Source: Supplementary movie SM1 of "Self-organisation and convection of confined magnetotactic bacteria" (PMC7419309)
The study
The authors fill square glass capillaries with a concentrated suspension of the magnetotactic bacterium Magnetospirillum magneticum AMB-1, apply a uniform magnetic field perpendicular to the capillary axis, film the population, and compare it with a hydrodynamic model.

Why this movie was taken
It is one of the experimental recordings of the population under the field. The cells carry magnetosomes, which act as a permanent magnetic dipole, and were selected for motility and one preferred swimming polarity; some non-motile and dead cells remain. The view is a single unlabelled greyscale microscope image with no fluorescent marker. The capillary axis (x) should run horizontally and the field axis (z) vertically. From the scale bar, the channel is about 200 µm high. Experiments used about 2 mT and were acquired at 10 frames per second; the playback speed and the moment of field switch-on in this file are not stated. Scale bar 50 µm.

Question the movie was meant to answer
Does the distribution of the bacteria in the channel change under a magnetic field, and if so where and how over time?

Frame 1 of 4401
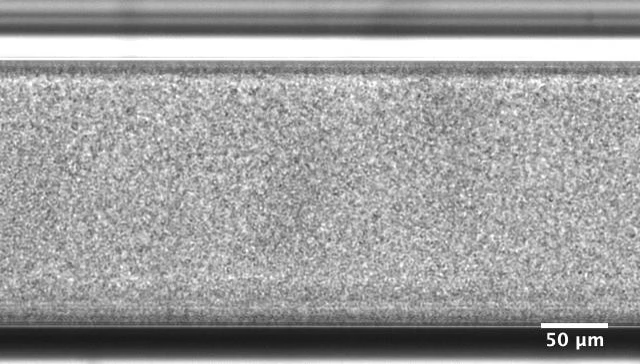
The bacteria are spread almost evenly through the channel, as a dense suspension with no strong collective order yet. A fine grain of overlapping, unlabelled cells fills the space between the glass walls without clear bands, clusters or cell-free zones. The faint broad shading may be small density differences, and the darker strips along both walls could be wall-associated cells but also edge optics, so I would not call them accumulation.

Each AMB-1 cell is a small spirillum, known from other work to have a flagellum at each pole and a chain of membrane-bound magnetite crystals, the magnetosomes, fixed along its axis. The chain makes the cell a compass needle: a field exerts torque on it, and at about 2 mT this should far outweigh thermal reorientation. The field only steers; the flagella provide the propulsion. Because these cells were selected for one polarity, most motile ones should swim toward the same wall, while dead cells can align but not advance.

The experiment asks what happens when this directed swimming meets a wall and crowded cells stir their shared fluid. The even spread suggests that the field is off or has only just begun to act, but one still frame cannot show swimming or cell orientation.

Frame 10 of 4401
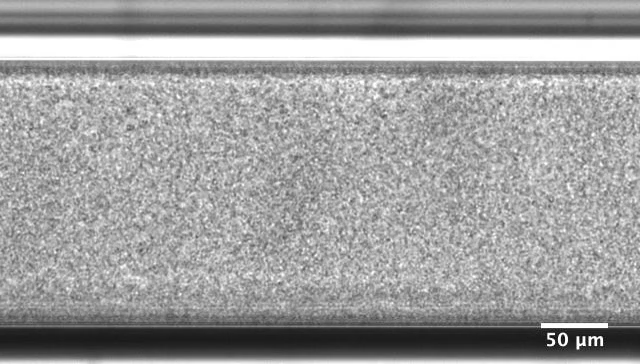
The bacteria are reshuffling within the suspension, but the population has not redistributed. Much of the fine grain has a new pattern, so individual cells have moved or turned, while part of it persists, as expected if many cells are slow or non-motile. The channel stays about equally filled from wall to wall, with no new band, plume or cleared zone. Swimming is the probable main cause; Brownian jostling, cell rotation and movement through the focal plane would add to it, and cells this crowded cannot be followed individually.

If the file keeps the 10 frames per second acquisition, this interval is about 0.9 s. AMB-1 swims at 44-49 µm/s on average in other work [PMC3861366], so a motile cell could cross a fair part of the channel in that time. Cells swimming in random directions would replace one another and leave density even, whereas sustained swimming toward one wall should begin to thin the opposite side. No such thinning shows, which fits a field that is off or very recently on, but does not decide between them.

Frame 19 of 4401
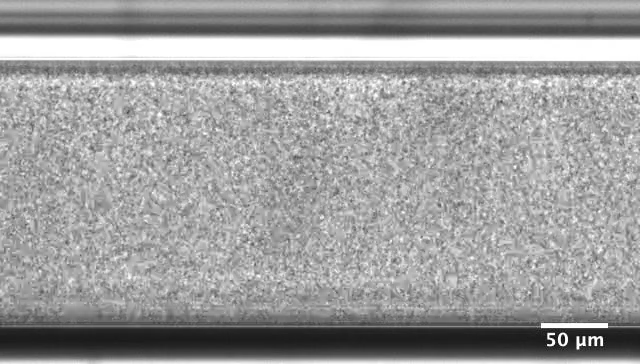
The suspension stays mixed: the bacteria still fill the channel from wall to wall, with no layer building up at either wall, no depleted zone opposite it and no plume. The small smooth patches and short straight streaks now in the grain follow the blocky pattern of video compression, so they should not be read as cell-free gaps or as cells aligning with the field. They also make the grain a weaker measure of individual swimming over this interval.

If the file keeps its acquisition rate, about 1.8 s have passed since the start. A population swimming together across the channel at a few tens of micrometres per second should by now have left a thinned strip tens of micrometres wide behind it. Its absence makes sustained, field-directed migration from the first frame less likely. The cells are probably still swimming in mixed directions, though slow swimmers, a large non-motile fraction or a very recent switch-on could look the same.

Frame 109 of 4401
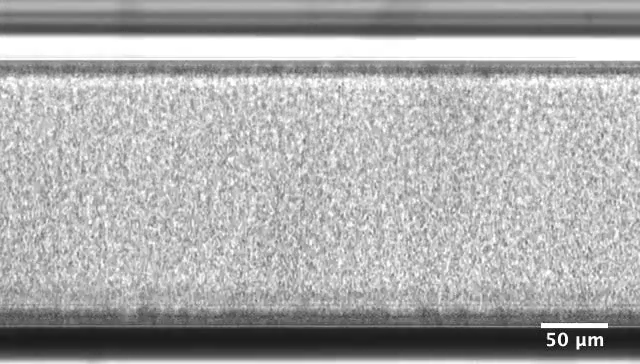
The bacteria have most likely turned to line up with the field, so switch-on probably fell just after the previous frame. By frame 25 the grain is drawn out across the channel, along the expected field axis, and it stays so. The suspension brightens by about a tenth in the same step while the glass beside it does not, which argues against a lamp change; aligned cells probably scatter light differently. Magnetic torque on the magnetosome chain should rotate a cell in well under a second, dead cells included, so alignment alone does not show swimming.

Redistribution follows within seconds. The layer along the lower wall darkens steadily from about frame 33 and turns mottled, probably because motile cells arrive and are held there by their own propulsion. The suspension meanwhile lightens by a further 2-4%, first near the opposite wall by about frame 49 and near mid-channel by about frame 90, or roughly 15 µm/s at the acquisition rate. This looks like the rear of the swimming population leaving the far side. The loss is small, so most cells left behind may be slow or non-motile. A thin strip on the far glass also darkens slightly, perhaps a minority of opposite polarity. No plume has formed; the wall layer's small bumps could be early clustering, but this is tentative.

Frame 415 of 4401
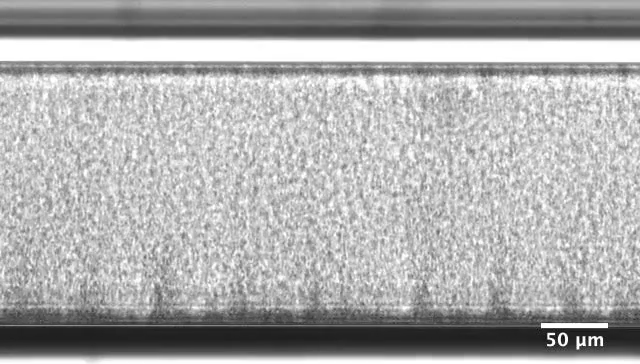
The bacteria at the lower wall have gathered into discrete plumes, which supports the earlier reading of the bumps there as early clustering. Short tufts stand on the wall layer by frame 160. From about frame 262, several stay near the same places, most of them roughly 55-80 µm apart, and the tallest now reach some 30-40 µm into the suspension.

The probable cause is hydrodynamic. Magnetic torque keeps motile cells pointing at the wall; blocked there, they still drive fluid backward with their flagella. Each cell therefore pumps fluid away from the wall and draws replacement fluid in along it. A slightly denser patch pulls in neighbours, and their combined outflow may carry cells into the channel. Competition for the same cells could set the spacing. Inflow along the wall cannot yet be followed, but cells suspended near the wall sink toward it at roughly 0.5-1 µm/s, as passive cells drawn in or slow swimmers would.

The far half of the channel lightens further, by about 6-7% since alignment against almost nothing near the plumes. Motile cells are therefore probably leaving it as a broad gradient, not a sharp cleared layer.

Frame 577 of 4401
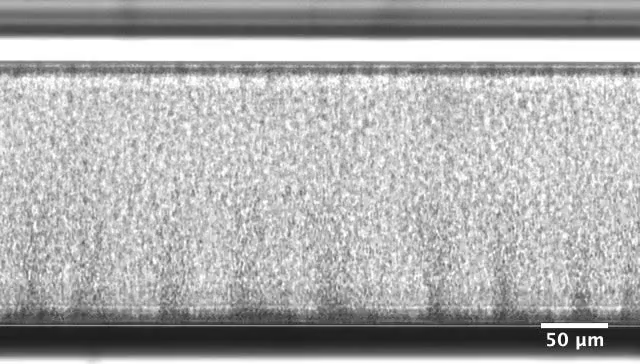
The bacteria are extending their plumes farther into the channel. The columns broaden and fade upward, and several now seem to reach about 60-80 µm from the lower wall, roughly twice their earlier height. The suspension between their bases stays lighter, which fits wall cells being drawn sideways into each column and carried up by the shared outflow, with fluid probably returning between columns.

The rise is slow: if the acquisition rate holds, about 2-3 µm/s over some 16 s. Motile cells in a column presumably still point at the wall and swim against the outflow, so the front may advance only where flow slightly outruns swimming; passively carried dead cells could also contribute.

Most columns persist, with spacing still about 50-80 µm, which suggests a self-sustaining pattern. Several have shifted about 5-13 µm in the same direction along the capillary. The suspended cells drift that way at only about 0.1 µm/s, so a background flow is an unlikely cause. A field slightly off the wall's normal could instead make blocked cells slide along the wall. The far half is now clearly lighter than the plume half, by some 7-8% since alignment, so this wall is probably being supplied from the whole channel.

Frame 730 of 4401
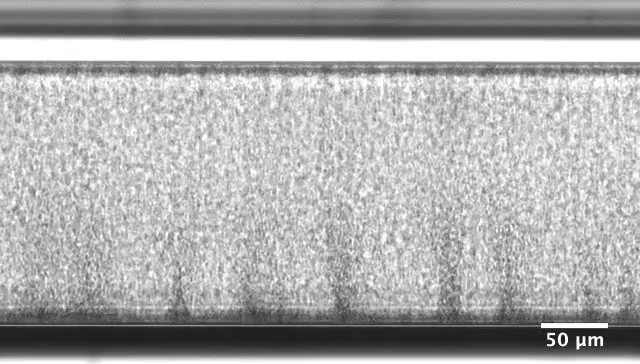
The bacteria are now concentrating into fewer, stronger plumes rather than building taller ones. The central columns have become darker and better bounded, while the suspension beside them is lighter. The columns near both ends of the view have faded or become diffuse. The tallest still reach about 70-80 µm from the wall, so their rise has slowed, perhaps because outflow there is close to balancing the cells' swimming toward the wall. Suspended cells farther out still drift away from the plume wall in places, at up to about 0.6 µm/s, so a weak outflow seems to reach beyond the dark columns.

Uneven competition would explain the concentration: a denser plume pumps more fluid and draws in more wall cells, starving weaker neighbours. Fluctuating supply, or columns moving out of focus, could also contribute.

The plumes keep creeping the same way along the capillary, but unequally, by about 2-12 µm. One adjacent pair has therefore closed from roughly 50 to 41 µm, probably by mutual attraction through inflow along the wall; the two remain separate. A drift shared equally by all plumes would not close that gap. The far half stays lighter.

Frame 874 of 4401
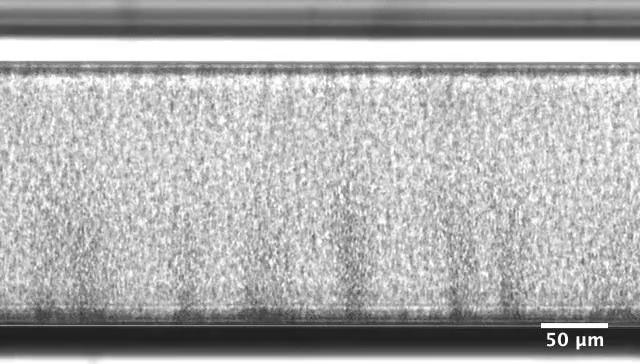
The bacteria are maintaining an established plume pattern, with cells now spread through broader columns rather than packed into sharper, darker ones. The central plume still lengthens slowly, from about 80 to roughly 95 µm, though its faint top makes this approximate. Its neighbours blur, and the narrow tuft beside it becomes a wider, paler column. Cells carried up by outflow probably spread sideways where the flow weakens, while aligned swimmers try to return to the wall.

The close pair narrows from about 41 to 38 µm, as its inner member keeps drifting while the outer one barely moves. This supports attraction through shared inflow, but the two have not merged.

A broad, diffuse column stands again at the end the drift comes from, so the earlier idea of strong plumes starving the end columns was too simple; supply appears to fluctuate. At the other end, cells remain in wall mounds without a clear column. The half of the channel away from the plumes stays lighter than at alignment.

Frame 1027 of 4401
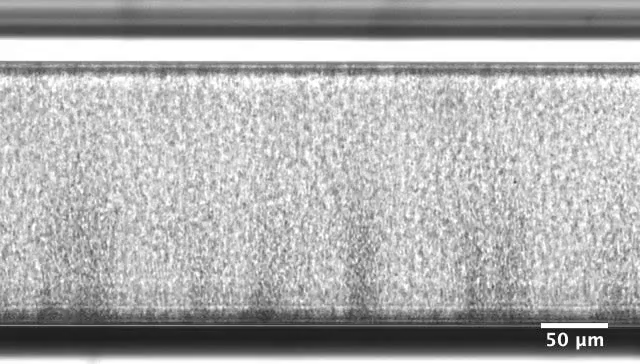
The bacteria are merging their plumes into fewer, broader ones. The close pair draws together again, from about 38 to roughly 25 µm, and cells now darken the space between the two, so they share one wide column that still has two denser edges. The inner member makes almost all of the move, which again suggests attraction through shared inflow along the wall; its drift matches the pattern's overall creep only in part.

The two columns on the other side of the central plume weaken instead. The smaller is now a faint haze, but its wall cells persist and slide about 9 µm toward its larger neighbour, which keeps a dark wall mound under a pale column. Cells remain at the wall there, but fewer appear to be carried up. Stronger neighbours may be taking their supply, though drift out of focus could also dim them.

The central plume drifts about 5-7 µm and widens, but does not clearly lengthen beyond about 85-95 µm, consistent with outflow and downward swimming nearing balance. The broad end column persists, and the far half of the channel stays lighter.

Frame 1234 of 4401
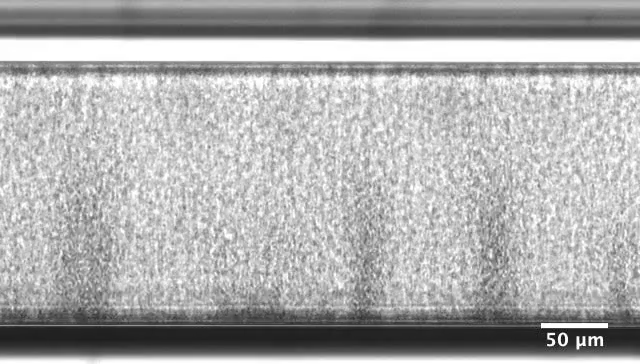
The bacteria have completed the merger: the close pair is now a single plume. Its two dense edges blur together by about frame 1096 and are gone by frame 1131. The shared column then tightens from roughly 50 to 25-30 µm wide and darkens, now reaching about 100 µm from the wall. Continued inflow along the wall from both sides probably squeezes the cells onto one axis, where their combined outflow carries them up.

A second, quieter merger runs beside the central plume. The smaller of the two weak columns has lost most of its height, but its wall cells keep sliding, some 20 µm, into the edge of their larger neighbour's mound. One low mound about 50 µm wide now lies in the gap, with too little outflow to hold a column. A low tuft likewise joins the base of the broad end column, which narrows.

A new column strengthens at the opposite end of the view. The central, merged and new plumes now stand about 95 µm apart, wider than the original 55-80 µm, so the pattern is coarsening. The far half of the channel stays lighter.

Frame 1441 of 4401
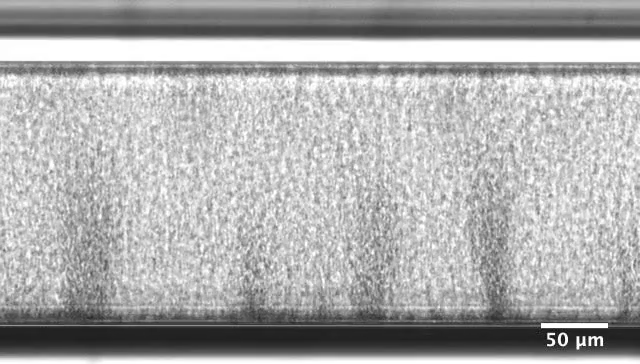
The bacteria in the low wall mound are lifting into a plume again. The column rises from the edge where the smaller neighbour's wall cells came in, and it carries on their steady creep along the wall. These pooled groups darken there by frame 1303, and a narrow column then reaches roughly 50-60 µm, or about 3 µm/s at the acquisition rate, similar to the first plumes. Each group alone had stopped sustaining a column, so their combined pumping was probably what restored the outflow. This newcomer stands about 90 µm from the central plume, close to the spacing of its neighbours.

The merged plume becomes darker and pinched at its base, flaring and leaning slightly toward the central plume higher up. The circulation can now be followed in the suspended cells: on the open sides of the merged and end plumes they drift inward near the wall at about 0.8 µm/s, rise above the columns and spread outward across the far half. Inward flow at the base and spreading above account for the pinched, flared shape. The central plume grows broader and paler, perhaps sharing cells with the newcomer.

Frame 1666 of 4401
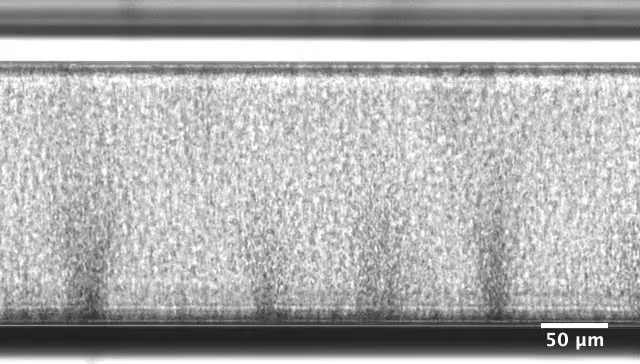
The bacteria are holding their plume pattern steady: no columns merge and none starts over about 22 s at the acquisition rate. The newcomer persists but stops strengthening. Its cells spread into a pale, wider column by about frame 1553, then regather over a narrow base, still only about 50-70 µm tall. It creeps roughly 10 µm and the central plume about 5 µm in the same direction, so they stay some 85-90 µm apart. At this distance, attraction through shared inflow is probably weak, unlike in the close pair that merged.

Cells keep moving through these stable sites. Beside the end and merged plumes, suspended cells stream inward near the wall at about 1 µm/s and sink toward it farther out, so each plume sits in its own circulation. The broad end plume becomes darker and pinched at its base, while the merged plume loses its lean and its upper part pales, perhaps as supply and outflow fluctuate.

The gap between the end plume and the newcomer widens to about 130 µm without filling. Much of it is swept by inflow toward the end plume, so stray cells may be carried off before they can cluster.

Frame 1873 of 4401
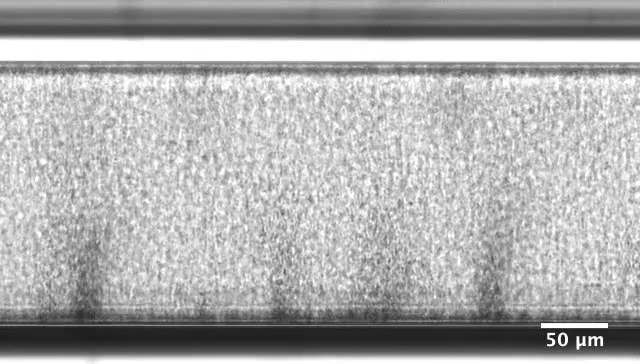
The bacteria are keeping their four main plumes, but are now feeding a small group into a large one. A low tuft of wall cells beside the end plume moves toward it by some 30 µm, at about 1.6 µm/s at the acquisition rate, leaving a wide dark shoulder at its base. The large plume barely shifts, and suspended cells stream toward it near the wall from both sides, at about 0.8 µm/s on the tuft's side and up to 2 µm/s on the other. Inflow therefore very probably pulls the smaller group in. The two have not fully merged.

The newcomer creeps about 11 µm toward the central plume, at roughly 0.5 µm/s, and its gap shrinks from about 85 to 75-80 µm. Suspended cells there move toward the central plume more slowly, at about 0.2-0.5 µm/s, and the newcomer's base has crept at a similar speed since it was far away, so attraction is not needed to explain this approach.

The newcomer and the central plume pale as they spread, and the end plume keeps a dense base under a weaker top, which suggests that supply and outflow still fluctuate. The gap between newcomer and end plume widens to about 145 µm. A faint wall tuft there might seed a new plume.

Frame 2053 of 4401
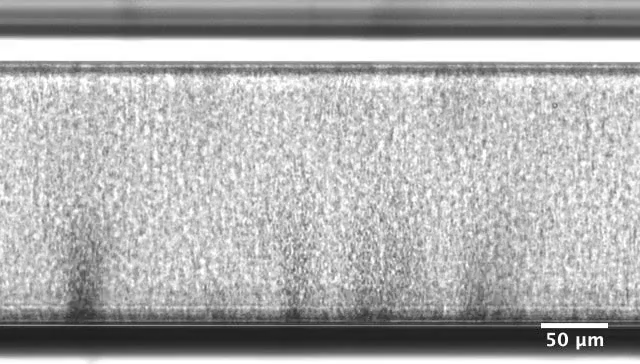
The bacteria are drawing the newcomer and central plumes together, while the merged plume's base leans in from the other side. The newcomer creeps about 10 µm toward the central plume, and the merged plume's base moves some 5-8 µm the opposite way, gradually over about 18 s at the acquisition rate. A uniform flow cannot carry plumes in opposite directions. Attraction through inflow along the wall is one cause. Another is lopsided supply: suspended cells stream into the merged plume at about 2 µm/s from its open side but at no more than 1 µm/s from the central side, which could push its base inward. The newcomer and central plume are now roughly 50-60 µm apart, and haze between them suggests their cells are starting to mix, but they remain separate.

The upper part of the merged plume lags behind its base, so the column slants away from the centre and pales. Wall cells are probably displaced first, while those aloft are carried outward by the circulation.

The end plume has absorbed its shoulder into one narrow, dark column, completing that capture, and suspended cells now rise through it at about 2 µm/s. The faint tuft in the wide gap, now about 160 µm, creeps some 13 µm toward the newcomer without growing into a plume.

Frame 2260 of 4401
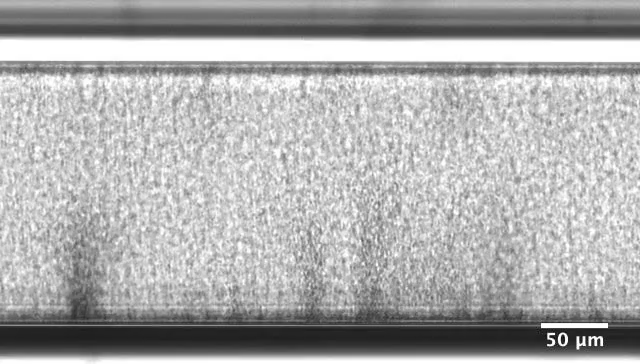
The bacteria are pulling the newcomer and central plumes together, while the merged plume splits. The newcomer creeps another 12-14 µm, again about 0.6 µm/s at the acquisition rate, leaving its base some 45 µm from the central one. The central column first spreads broadly, then narrows, darkens and reaches roughly 90-95 µm, so its cells have probably regathered around a stronger outflow.

The merged plume's dense base comes apart. One group of its wall cells keeps moving inward, by about 13 µm, as a low mound now some 70 µm from the central base. The rest regather about 20 µm farther out than the old base, beneath where the lagging upper part had been, under a pale column. The outer cells may be held by the column's own remaining circulation, while the inner ones come within reach of the central plume's inflow.

The end plume holds its place, with suspended cells streaming in along the wall on both sides and rising through it. In the wide gap, now about 170 µm, the same small wall tuft as before creeps another 12 µm and stands 55-60 µm from the newcomer; it has still not lifted.

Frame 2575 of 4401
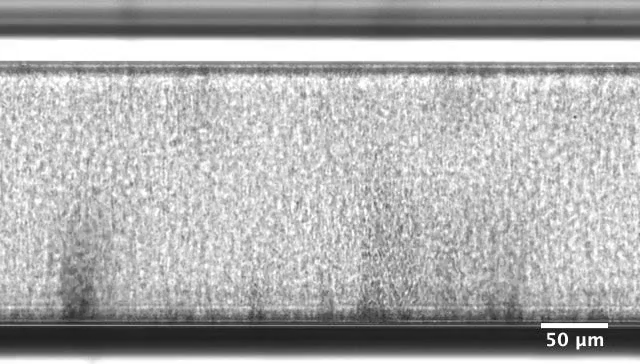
The central plume is probably absorbing the newcomer's cells before the two bases meet. The newcomer keeps its column until about frame 2365, then fades from the top down to a low wall tuft by about frame 2470. Its base creeps only some 12 µm closer, leaving a gap near 30 µm, while the central column broadens to about 40 µm and reaches roughly 100 µm. Stronger inflow along the wall may be robbing the newcomer of the cells that drove its outflow, although cells dispersing into the bulk would also dim it. Unlike the first merger, one partner collapses before fusing.

The central column spreads mainly toward the merged plume. The inner wall group split from that plume stands in this haze as a small tuft and moves another 8 µm toward the central base. The merged plume's outer cells regain a dark base of two tufts under a pale column, so they are regathering without yet lifting strongly.

The small tuft in the wide gap moves about 15-17 µm toward the newcomer and central plume without growing into a column. The end plume stays anchored but widens and pales above its base, as suspended cells rise through it at about 1.5 µm/s and sink again on both sides.

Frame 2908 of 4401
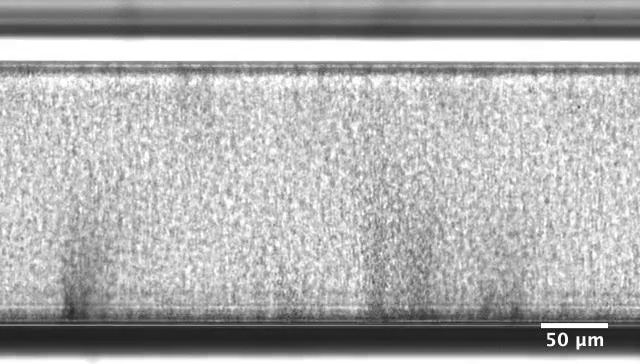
The central plume has captured the newcomer's remaining cells and is drawing in a second group from its other side. The newcomer's low tuft slides toward it by roughly 25-30 µm at about 1.3 µm/s at the acquisition rate, faster than its earlier creep, and is continuous with the central base by about frame 2797. Faster approach at shorter range fits stronger inflow along the wall near the plume, and makes dispersal into the bulk an incomplete explanation for the newcomer's fading.

The inner group split from the merged plume meanwhile moves about 24 µm the opposite way, to the far edge of the same column. The enlarged column is now about 50 µm wide and reaches roughly 100 µm. The two denser strands it shows from about frame 2853 therefore probably mark these sources: the central plume with the newcomer's cells on one side, and the inner group on the other. They do not yet share one outflow axis.

The small gap tuft also moves some 25 µm toward this column and becomes diffuse, perhaps because cells are being drawn from it. Beyond, the merged plume keeps two wall tufts under pale haze without lifting strongly. The end plume shifts some 6 µm outward, its base pinching as its top flares.

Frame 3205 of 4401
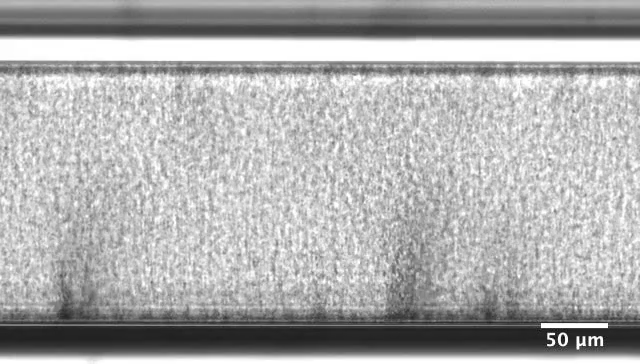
The bacteria in the central plume have regathered around one axis, completing the capture of both incoming groups. Its two denser strands blend by about frame 3057, and the column narrows from roughly 50 to 25-30 µm while still reaching about 100 µm. The edge on the newcomer's side moves most, by some 18 µm. Suspended cells now stream toward the column near the wall from both sides at about 1-1.5 µm/s, which would squeeze captured cells inward, and rise through it before spreading across the far half. The upper column at first trails behind the shifting base, then straightens, as though wall cells are drawn in first and the outflow follows. This repeats the first merger's broaden-then-tighten sequence.

The small tuft keeps creeping the same way, about 20-24 µm at 0.7-0.8 µm/s at the acquisition rate. It sharpens near frame 3057, then fades without lifting, so it is probably being fed into the central plume rather than seeding its own.

The merged plume's cells now favour the inner of two wall tufts under pale haze. The end plume pales and its base divides into two tufts, possibly a fluctuation in supply; the inflow beside it has also weakened, to about 1-2 µm/s.

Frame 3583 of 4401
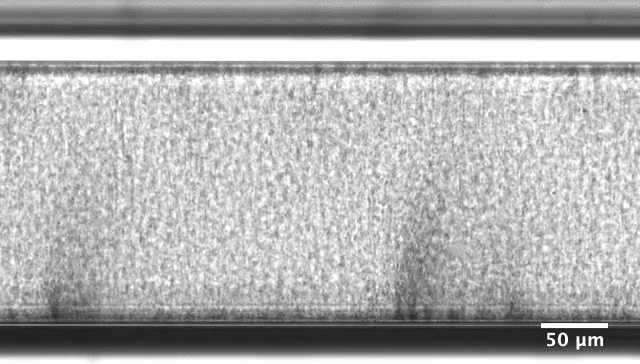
The bacteria are sustaining the central plume while its neighbours weaken. The column stays within about 5 µm of its place, dense below and reaching roughly 100 µm. Suspended cells stream into it near the wall at about 2 µm/s from both sides, rise through it at a similar speed, spread outward across the far half and sink again, closing a circulation on each side over some 38 s at the acquisition rate.

The small tuft creeps another 15 µm or so toward it by frame 3394, then fades. A faint remnant can still be followed to within about 30 µm of the base, speeding up to about 1.8 µm/s. That matches the inflow around it, so its cells are probably being captured, although the last step is too faint to see.

The merged plume's inner tuft fades and the outer one persists, some 75-80 µm from the central plume, under pale haze. A faint wall tuft between them may hold inner cells being drawn centrally, as though the central inflow strips the nearer cells first.

The end plume's base regathers, divides briefly, then regathers about 8 µm farther out under a paler column, perhaps pushed by stronger inflow from the open gap. Some 260 µm of wall beside it now bears no established column, further weakening any fixed preferred spacing.

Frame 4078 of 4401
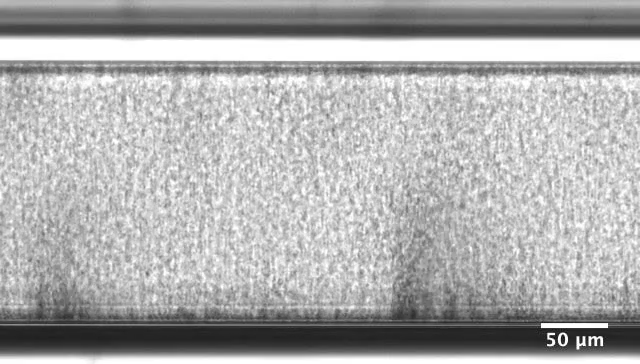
The central plume keeps its supply and outflow near balance for another 50 s or so at the acquisition rate, staying within a few µm of its place and reaching roughly 90-100 µm. Suspended cells still stream in along the wall at about 1.5-2 µm/s and rise through it. Its last neighbour on the merged-plume side is being lost: the outer wall tuft, still distinct near frame 3665, turns diffuse and is nearly gone by frame 4078. The tuft closer in persists about 30-35 µm from the central base, strengthening around frames 3913-3995 without closing in, although suspended cells beside it are moving toward the plume. My idea that central inflow strips the nearest cells first therefore looks too simple; outer cells may be feeding this inner tuft as fast as it loses them, though dispersal is possible.

The end plume's base broadens into two tufts, which close from about 24 to 16 µm by frame 3913 but then stop short of fusing. Short-range attraction apparently does not always complete a merger; fluctuating supply may keep both sites fed. The long gap stays without a column. Flow near its wall runs toward the plume at either end, which would sweep stray cells out of it.

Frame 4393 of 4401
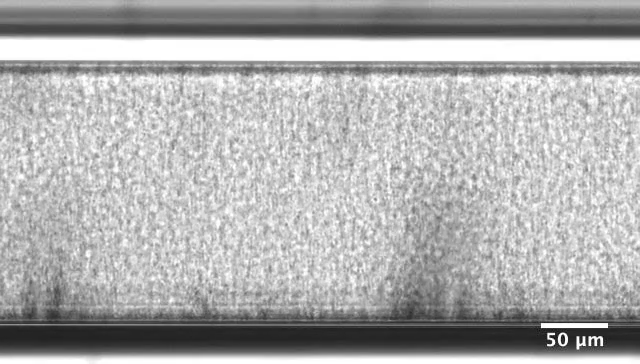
The bacteria keep the central plume going, but its wall cells now spread over a broader base. The column first gathers onto a narrow base, near frame 4183, while the nearby inner tuft fades. By frame 4341 a tuft stands out again some 40 µm from the main base, and pale haze joins the two under a column about 50 µm wide and still roughly 90 µm tall. Inflow along the wall, still about 1.2-1.6 µm/s, probably drew the first cells in, while fresh arrivals collected at the edge, though cells could also have been shed from the main base.

The end plume's two tufts sharpen and shift about 8-10 µm away from the center, still some 18 µm apart, under a paler column. In the long gap a small wall tuft strengthens and creeps about 13 µm toward the central plume, possibly a new seed, but it has not lifted.

Over the movie, redistribution has concentrated at one wall, with plumes that form, merge, fade and lift again rather than settling into a fixed spacing. The far half became several percent lighter within the first minute and has stayed so. It was never swept clear, perhaps because non-motile cells stay and the circulation keeps stirring them.

